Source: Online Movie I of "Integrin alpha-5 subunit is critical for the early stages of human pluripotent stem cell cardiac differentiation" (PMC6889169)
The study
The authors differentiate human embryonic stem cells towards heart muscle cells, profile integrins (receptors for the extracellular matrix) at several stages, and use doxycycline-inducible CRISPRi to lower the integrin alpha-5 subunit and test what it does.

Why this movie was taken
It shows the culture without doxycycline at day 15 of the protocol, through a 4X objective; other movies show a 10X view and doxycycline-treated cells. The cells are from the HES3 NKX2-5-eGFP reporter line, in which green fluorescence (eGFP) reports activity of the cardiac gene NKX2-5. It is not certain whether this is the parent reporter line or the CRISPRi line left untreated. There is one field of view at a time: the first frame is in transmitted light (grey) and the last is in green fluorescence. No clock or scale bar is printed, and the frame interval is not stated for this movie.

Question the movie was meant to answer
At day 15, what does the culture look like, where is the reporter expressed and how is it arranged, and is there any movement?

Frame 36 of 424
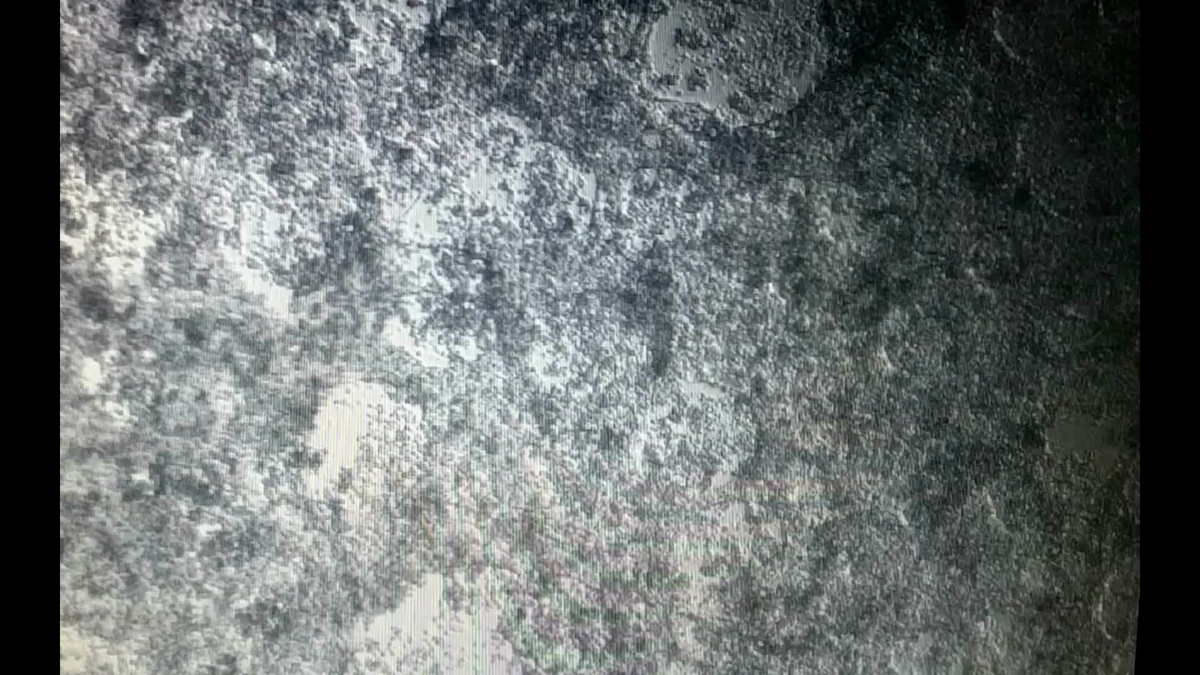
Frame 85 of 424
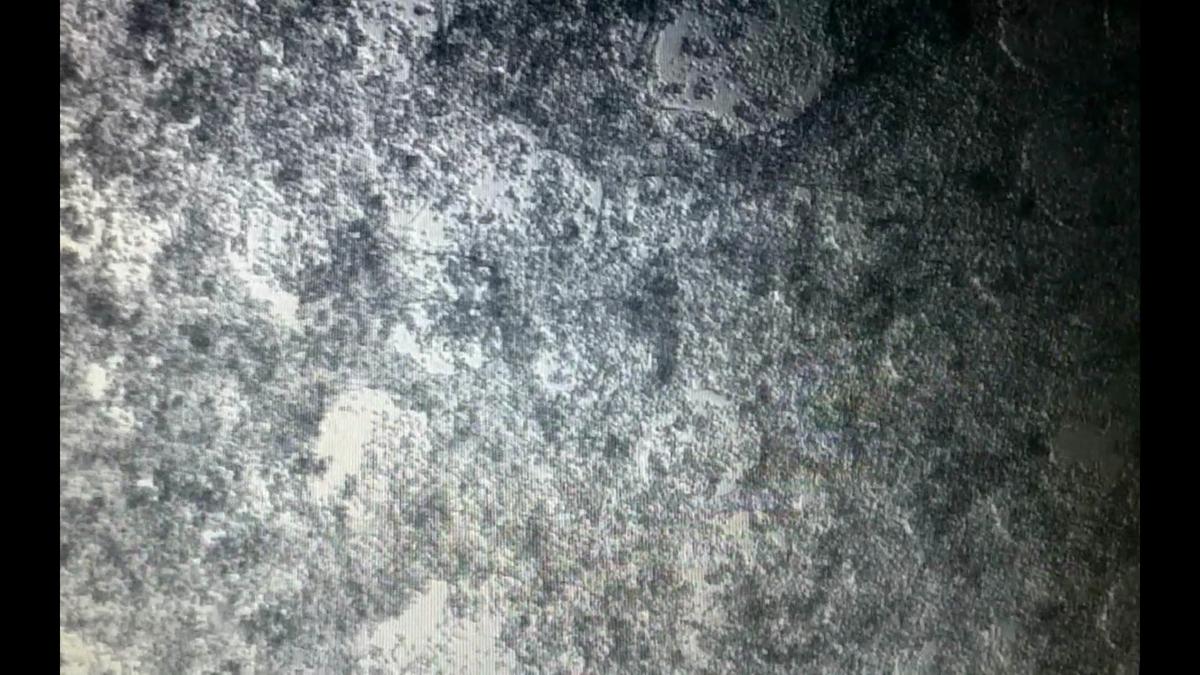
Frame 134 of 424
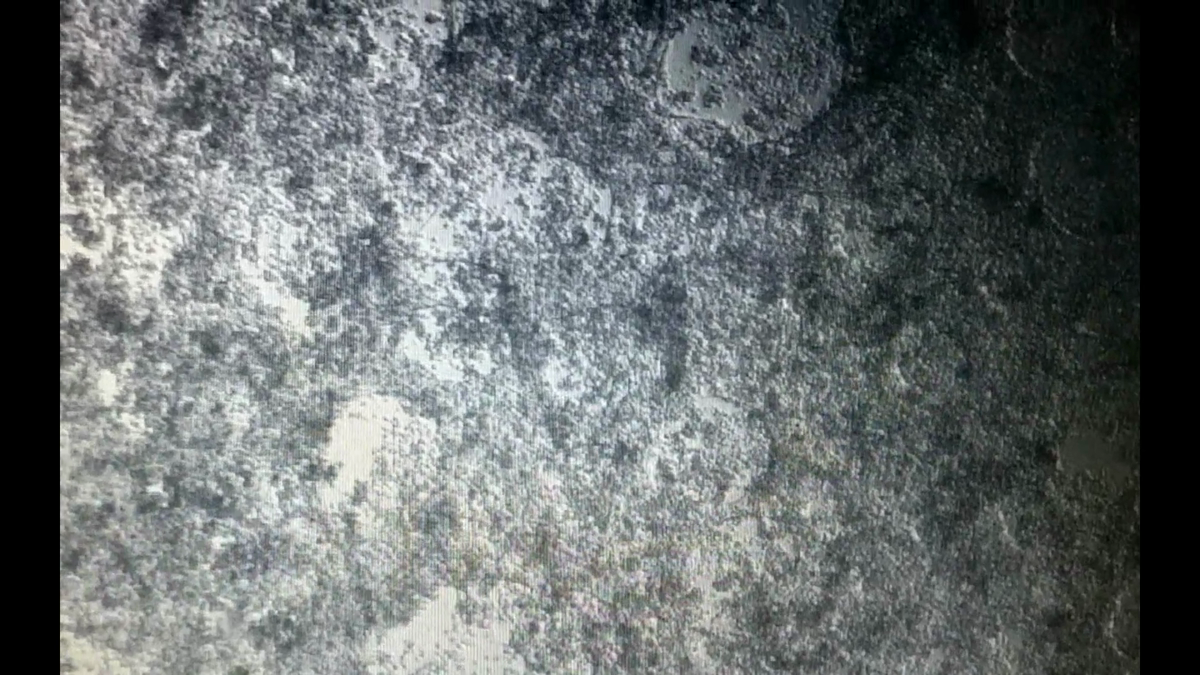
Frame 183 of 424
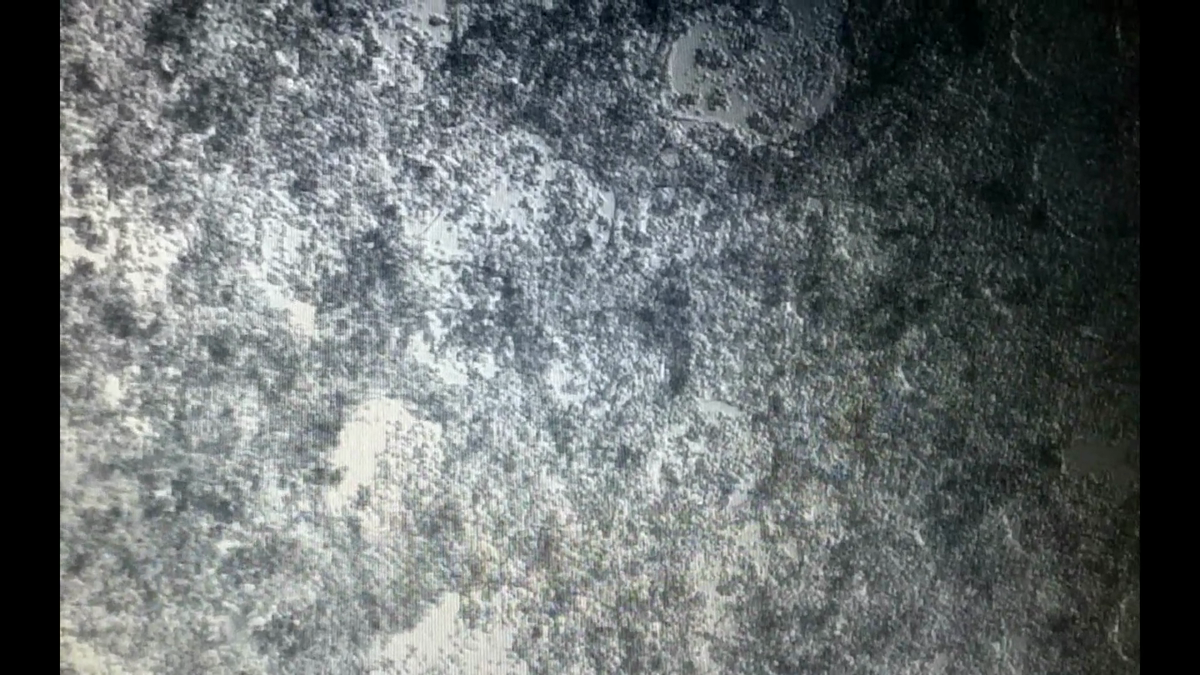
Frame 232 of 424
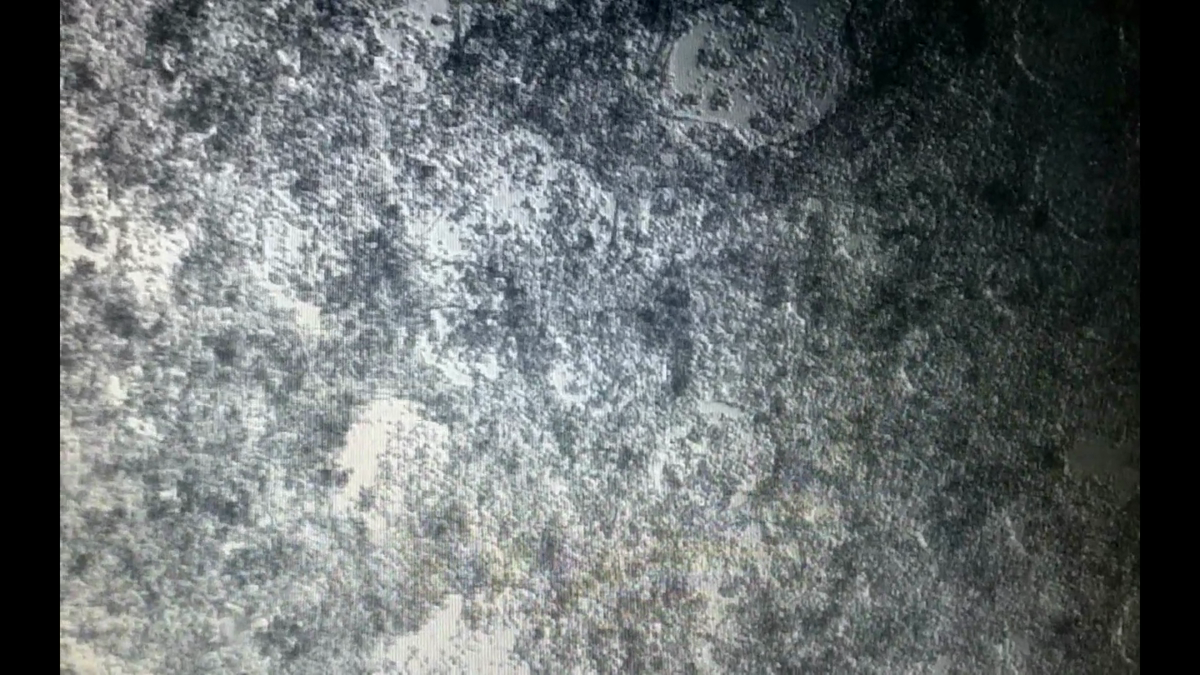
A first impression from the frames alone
One contraction wave takes most of a beat to cross the field, always in the same direction. Frames: regions shorten in a fixed order every ~24 frames. In fluorescence the far edge follows the cluster side by about 18 frames, so the sheet is hardly ever wholly at rest. Knowledge: well-coupled cardiomyocyte sheets usually look nearly synchronous at video rate, and slow crossing occurs with immature coupling, low excitability or a circulating wave. Inference: conduction is slow, or this is one limb of a re-entrant circuit, where the next wave enters as the last leaves. Reporter-poor islands could lengthen the path. Tissue motion alone cannot separate these, and dragging by neighbours can distort the delays.

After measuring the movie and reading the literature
Heartbeat wave takes nearly one beat to cross
In one fluorescent recording of lab-grown human heart cells, seven of seven beats swept across the field as a slow wave in the same direction, taking most of a beat; whether the electrical signal itself is that slow was not tested.

No electrical test can be run on these files, so the cause of the delay stays untested. What can be tested is how the tissue moves.

A sheet of heart cells usually looks as if it contracts all at once on ordinary video. The first reader proposed that here each beat crosses the field slowly and always one way. In fluorescence this holds. I measured local change of area, which hand-held shift and rotation cannot mimic. The period is 23.7 frames. In seven of seven beats shortening runs from left to right through eight of nine columns, and in six of seven through all nine, with about 20 frames, 0.85 of a beat, between the ends. Some region is shortening at almost every moment. A template tracker agrees on three of three rows, and a plane wave fits with coherence 0.95.

The transmitted-light part supports this only weakly. Its overall trend is left to right, but none of eight beats is ordered through every column, the middle is flat or slightly reversed, and energy gathers at two opposite phases. 'Both views' is therefore too wide.

Could neighbours simply be dragged? A planted synchronous patch gave two opposite plateaus and a standing index of 1.00; a planted wave gave a ramp but an index of 0.50. Fluorescence gives a ramp and 0.07, so elastic dragging alone is unlikely there. Transmitted light (0.61) and the 10X control (0.75 and 0.59) remain ambiguous.

Of five other movies, one control repeats a travelling pattern clearly and one partly; one dox movie is unclear; two dox movies show no beat. Those two argue against a camera artefact but cannot test the wave.

The best explanation is slow one-way spread in an immature sheet from a source outside the field. The speed, about 3.7 mm/s, assumes the figure's scale and 30 frames per second; a comparable sheet was measured at 35 mm/s, so the estimate may be wrong or partly mechanical. Re-entry is possible but not shown: winding is zero on both loops in each view of this movie, while some loops in other movies are non-zero in weak or mixed maps. The role of the islands was not tested.

The source paper uses the movie for network structure and reports contraction amplitude, with no direction, delay or speed. Slow immature conduction and re-entry are known. What is left as new is one unreported, slow travelling contraction in a published movie. Whole-well voltage or calcium mapping, with a clock, a scale, pacing and a cut, would decide.

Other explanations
1) Near-synchronous activation with elastic dragging: predicts two opposite phases and R near 1. Fluorescence does not fit (R 0.07); transmitted light and both 10X parts could partly fit. About 10% for fluorescence; viscoelastic drag or two out-of-phase sources were not modelled. 2) Re-entry with the field on one limb: about 15%. For: crossing time near the period and fixed direction. Against: winding 0 on 2 of 2 loops in fluorescence and 2 of 2 in transmitted light; crossing time depends on field width. Elsewhere winding is non-zero on some loops: 60 fps control -1 inner, 0 outer; 10X fluorescence -1 inner, 0 outer; 60 fps dox +1 on both. These are weak or mixed-strain maps and are neither proof nor exclusion. 3) Shake, rolling shutter, screen moire: about 2%; two dox movies filmed the same way show no beat, though they are different cultures. 4) Islands lengthen the path: untested; isochrones were not compared with island outlines.

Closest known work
Nearest: PMC5339708 (opened): hESC-CM monolayer on electrodes, pacemaker spread at about 35 mm/s at day 18 rising to 120 mm/s at day 28. Same: slow conduction in an immature sheet. Differs: electrical, and about ten times faster than the speed inferred here. PMC7511828 (opened): motion-vector plus electrode mapping of hiPSC-CM sheets; one-way spontaneous excitation but contraction from several sites; 0.19-0.23 m/s paced at 44-66 days. PMC7210299 (opened): optical mapping of differentiating cells, including day 10-15 maps; unstable wavefronts and possible re-entry in heterogeneous layers; cites Kadota 2012 (re-entry in hPSC-CM sheets, not opened). PMC10487143 (opened): review; reduced conduction velocity facilitates re-entry. PMC4585316, PMC6438583, PMC4452796: search openings only. Left as new: only that this published movie contains an unreported travelling contraction taking about 0.85 of a beat to cross.

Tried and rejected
First synthetic test (96 frames) discarded because SNR leaked; rerun at 182 frames. Removing fitted zoom dropped because zoom oscillates at the beat period and so contains tissue motion. First 10X run gave no output, repeated. R alone rejected as proof: a planted wave gives 0.50 and the weak dox movie gives 0.15. Singularity counts unreliable where strain is weak. Identity of the field across the two views judged only by eye.

